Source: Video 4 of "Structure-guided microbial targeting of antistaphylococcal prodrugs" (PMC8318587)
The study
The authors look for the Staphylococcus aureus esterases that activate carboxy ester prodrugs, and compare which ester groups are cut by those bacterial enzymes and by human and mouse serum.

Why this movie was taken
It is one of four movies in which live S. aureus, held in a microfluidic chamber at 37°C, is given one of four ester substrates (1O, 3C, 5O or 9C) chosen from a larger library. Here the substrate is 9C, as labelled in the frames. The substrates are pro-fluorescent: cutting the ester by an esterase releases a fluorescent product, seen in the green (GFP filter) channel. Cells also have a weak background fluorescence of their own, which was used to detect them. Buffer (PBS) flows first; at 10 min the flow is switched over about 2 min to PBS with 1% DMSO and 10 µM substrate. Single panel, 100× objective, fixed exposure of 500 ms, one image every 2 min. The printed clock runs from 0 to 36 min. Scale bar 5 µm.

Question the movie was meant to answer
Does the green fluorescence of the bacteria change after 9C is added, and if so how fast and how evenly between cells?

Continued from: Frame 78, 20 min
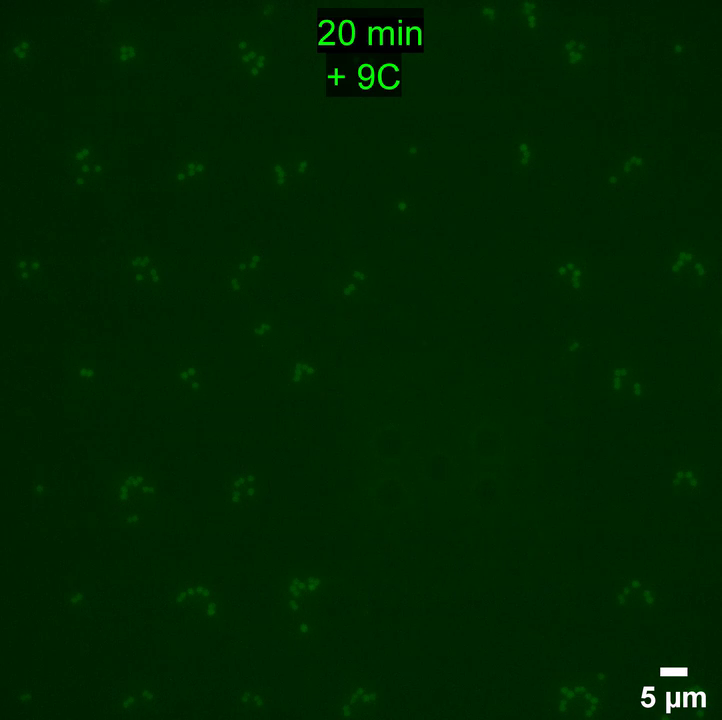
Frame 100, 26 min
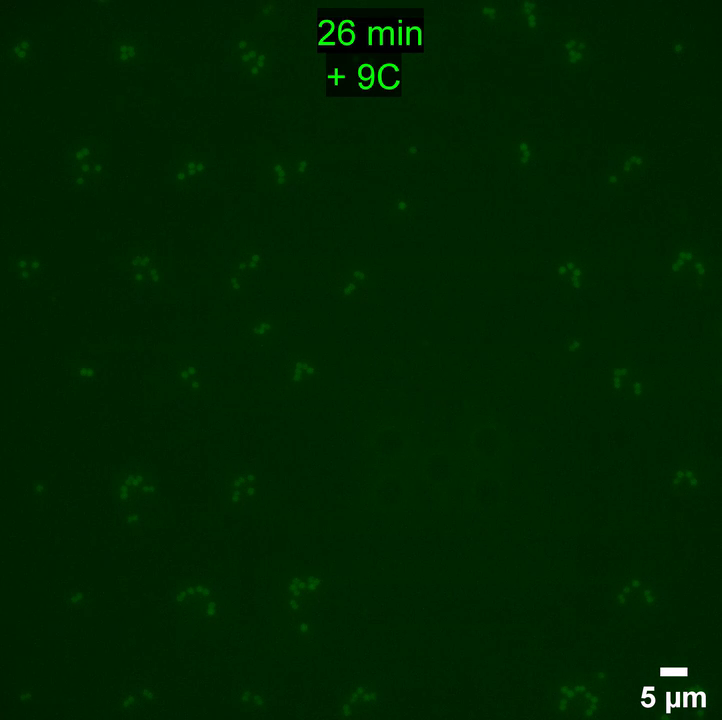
The cells still hold no visible product from 9C at 26 min, about 14 min after the buffer exchange should have finished. Singles, pairs and larger groups all stay within a few per cent of their 20 min autofluorescence, and no late-responding cell has appeared.

The extra time is informative because retained product adds up, so the flat signal tightens the limit on net accumulation. Very slow conversion, or a small gain offset by bleaching, could still hide within the cells' own glow. The flat signal does not by itself exclude a balance in which product leaks out as fast as it forms. But the substrates of this kind of library share a fluorescein core [PMC10099132], and cells in the companion 3C movie hold enough product to be more than five times their baseline by now. Loss alone is therefore an unlikely explanation if 9C releases the same dye. Poor cleavage of the 9C ester remains plausible, but this movie alone cannot separate it from poor entry.

The steady glow and intact groups give no sign of lysis in 1% DMSO, and no clear division is visible, as expected without a carbon source.

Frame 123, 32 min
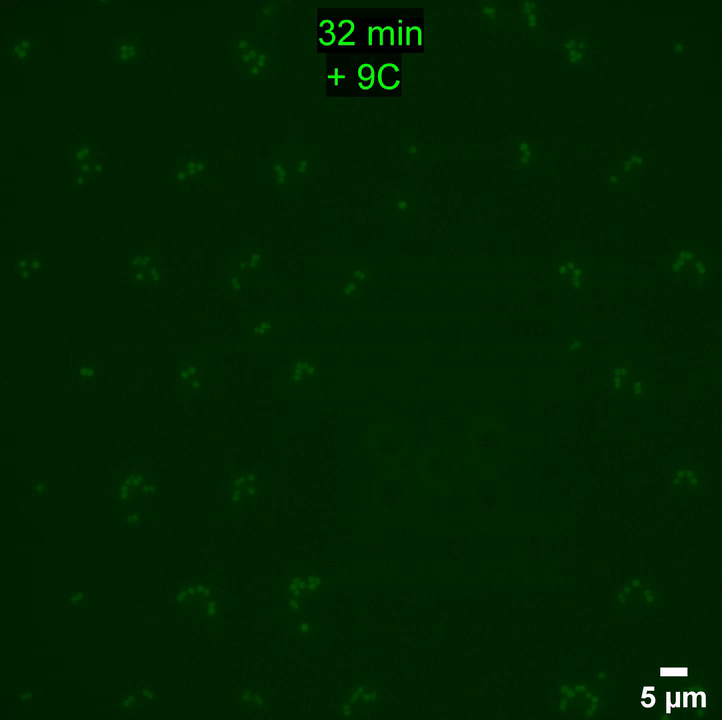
The cells still hold no visible product from 9C at 32 min, about 20 min after the buffer exchange should have finished. Singles, pairs and larger groups all stay near their 26 min autofluorescence, with no late responder, so the answer so far is no detectable change, shared evenly across the population.

This movie has no internal positive control, so whether such cells can take up and cleave this kind of probe has to be judged from the companion substrates. There nearly all cells respond: by now they are about 3 times their baseline with 5O, 3.6 times with 1O and over 6 times with 3C. *S. aureus* cells in this kind of chamber are therefore competent, and the silence here more likely belongs to 9C itself. Poor fit of 9C to the esterases remains a plausible but unproven cause.

The groups keep their members with no clear division beyond a typical rich-medium doubling time, which strengthens the case for little growth in PBS.

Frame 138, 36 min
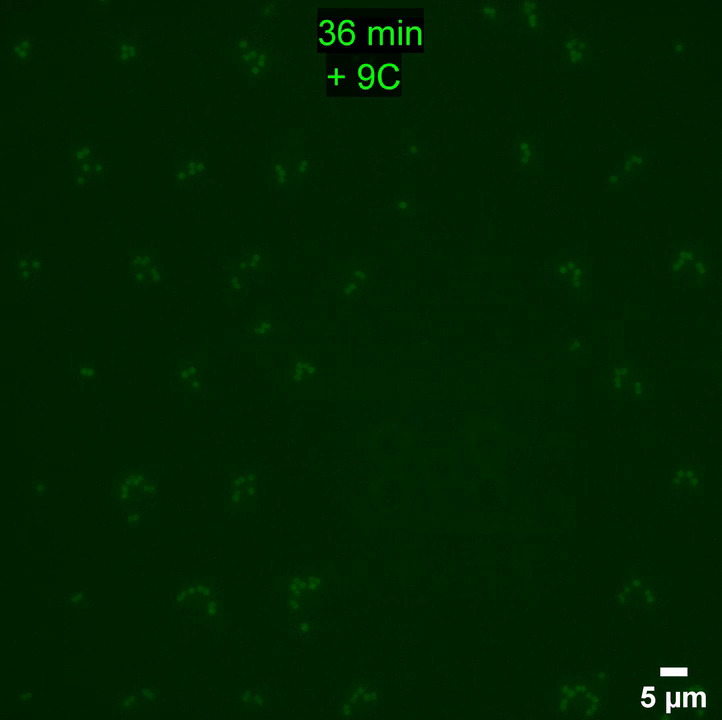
The cells end the movie without visible product from 9C: at 36 min, about 24 min after the buffer exchange should have finished, singles, pairs and larger groups sit within about 3% of their 32 min autofluorescence. No coccus has brightened ahead of its neighbours, and the open medium stays dim.

The answer here is therefore no detectable net accumulation in any cell I can follow: the typical cell ends about 4% below its level just before 9C, and none ends more than a fifth above it. This uniformity is not evidence that esterase levels are equal between cells, because an enzyme that barely cuts 9C would leave such differences hidden.

If poor cleavage is the cause, which remains a guess, the 9C acyl group would probably be a weak choice for a prodrug meant to be unmasked inside *S. aureus*. Slow entry, or failed delivery of 9C in this run, would still look the same; purified-enzyme or lysate assays could test cleavage without the membrane barrier.

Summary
Resting *S. aureus* cocci, held in microfluidic traps, were tested for their ability to take up 9C, cut its ester and keep the fluorescent product. From 0 to 8 min in PBS, singles, pairs and clusters showed only weak autofluorescence, probably partly from flavins, which slipped by about 9% before any substrate. The flow began to change at 10 min, and the "+ 9C" label appears at 12 min. From 12 to 36 min the typical cell stayed within about 5% of its level just before 9C, and none of the 68 cells followed rose by more than about a fifth.

The medium did not brighten either. The general background fell by about a third through the movie, starting before the switch and including a square block of the chip that largely excludes fluid. The groups kept their members without clear division, consistent with little growth without a carbon source.

The cells therefore did not visibly accumulate product. In the companion movies nearly all cells brightened: about 3-fold with 5O, 3.6-fold with 1O and more than 6-fold with 3C. Poor cleavage of 9C by the esterases is plausible. Slow entry, very slow conversion or failed delivery would look similar; product loss is less likely, because 3C cells keep theirs.

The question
No: after 9C is added, the bacteria show no detectable rise in fluorescence, so there is no rate to estimate. The absence of response is even: the spread between cells does not change, and no cell, alone or grouped, brightens ahead of its neighbours. Comparing 8–10 min with 12–36 min shows this, with 36 min the strongest test, about 24 min after the exchange should have finished.

The movie answers clearly for large changes: the same comparison finds a rise of more than a quarter in at least 96% of cells by 36 min in each companion movie, and in none here. It answers only partly for small ones, since changes of a few per cent in the typical cell, or up to about a fifth in one cell, are within drift and focus. It does not show why 9C fails to give signal, and it has no internal proof that 9C arrived.

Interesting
1. The medium does not brighten with 9C, whereas it jumps by 12 min with 1O and more weakly with 5O, so flow alone does not hide free fluorophore. This could mean 9C resists hydrolysis outside cells, as a useful prodrug ester should; esters of this fluorescein type are reported to have low background hydrolysis [PMC11279797]. The medium also stays dim with 3C, whose cells brighten strongly. Confidence is moderate, because arrival of 9C is not shown. Incubating 9C in cell-free PBS at 37°C, with a fully hydrolysed control, would test it.

2. The prodrug-activating esterase FrmB (FphF) tolerates chain length but is hindered by branching next to the ester carbonyl [PMC8957240]. If 9C is branched there, which the movie does not show, that could explain silence beside the strong 3C response. Confidence is low. Measuring purified FrmB and GloB, and cell lysate, on 3C and 9C side by side would separate poor cleavage from poor entry.

3. Background falls before and after the switch, and the cells' own glow falls in the first minutes, as also happens before substrate in the 1O and 5O movies. Because the fluid-excluding block fades too, bleaching of chip material or lamp decline is likelier than a change in the medium. I am sure of the fall but unsure of its cause. Cells without substrate, imaged at several exposure intervals, would separate these possibilities and show how much slight cleavage could be masked.

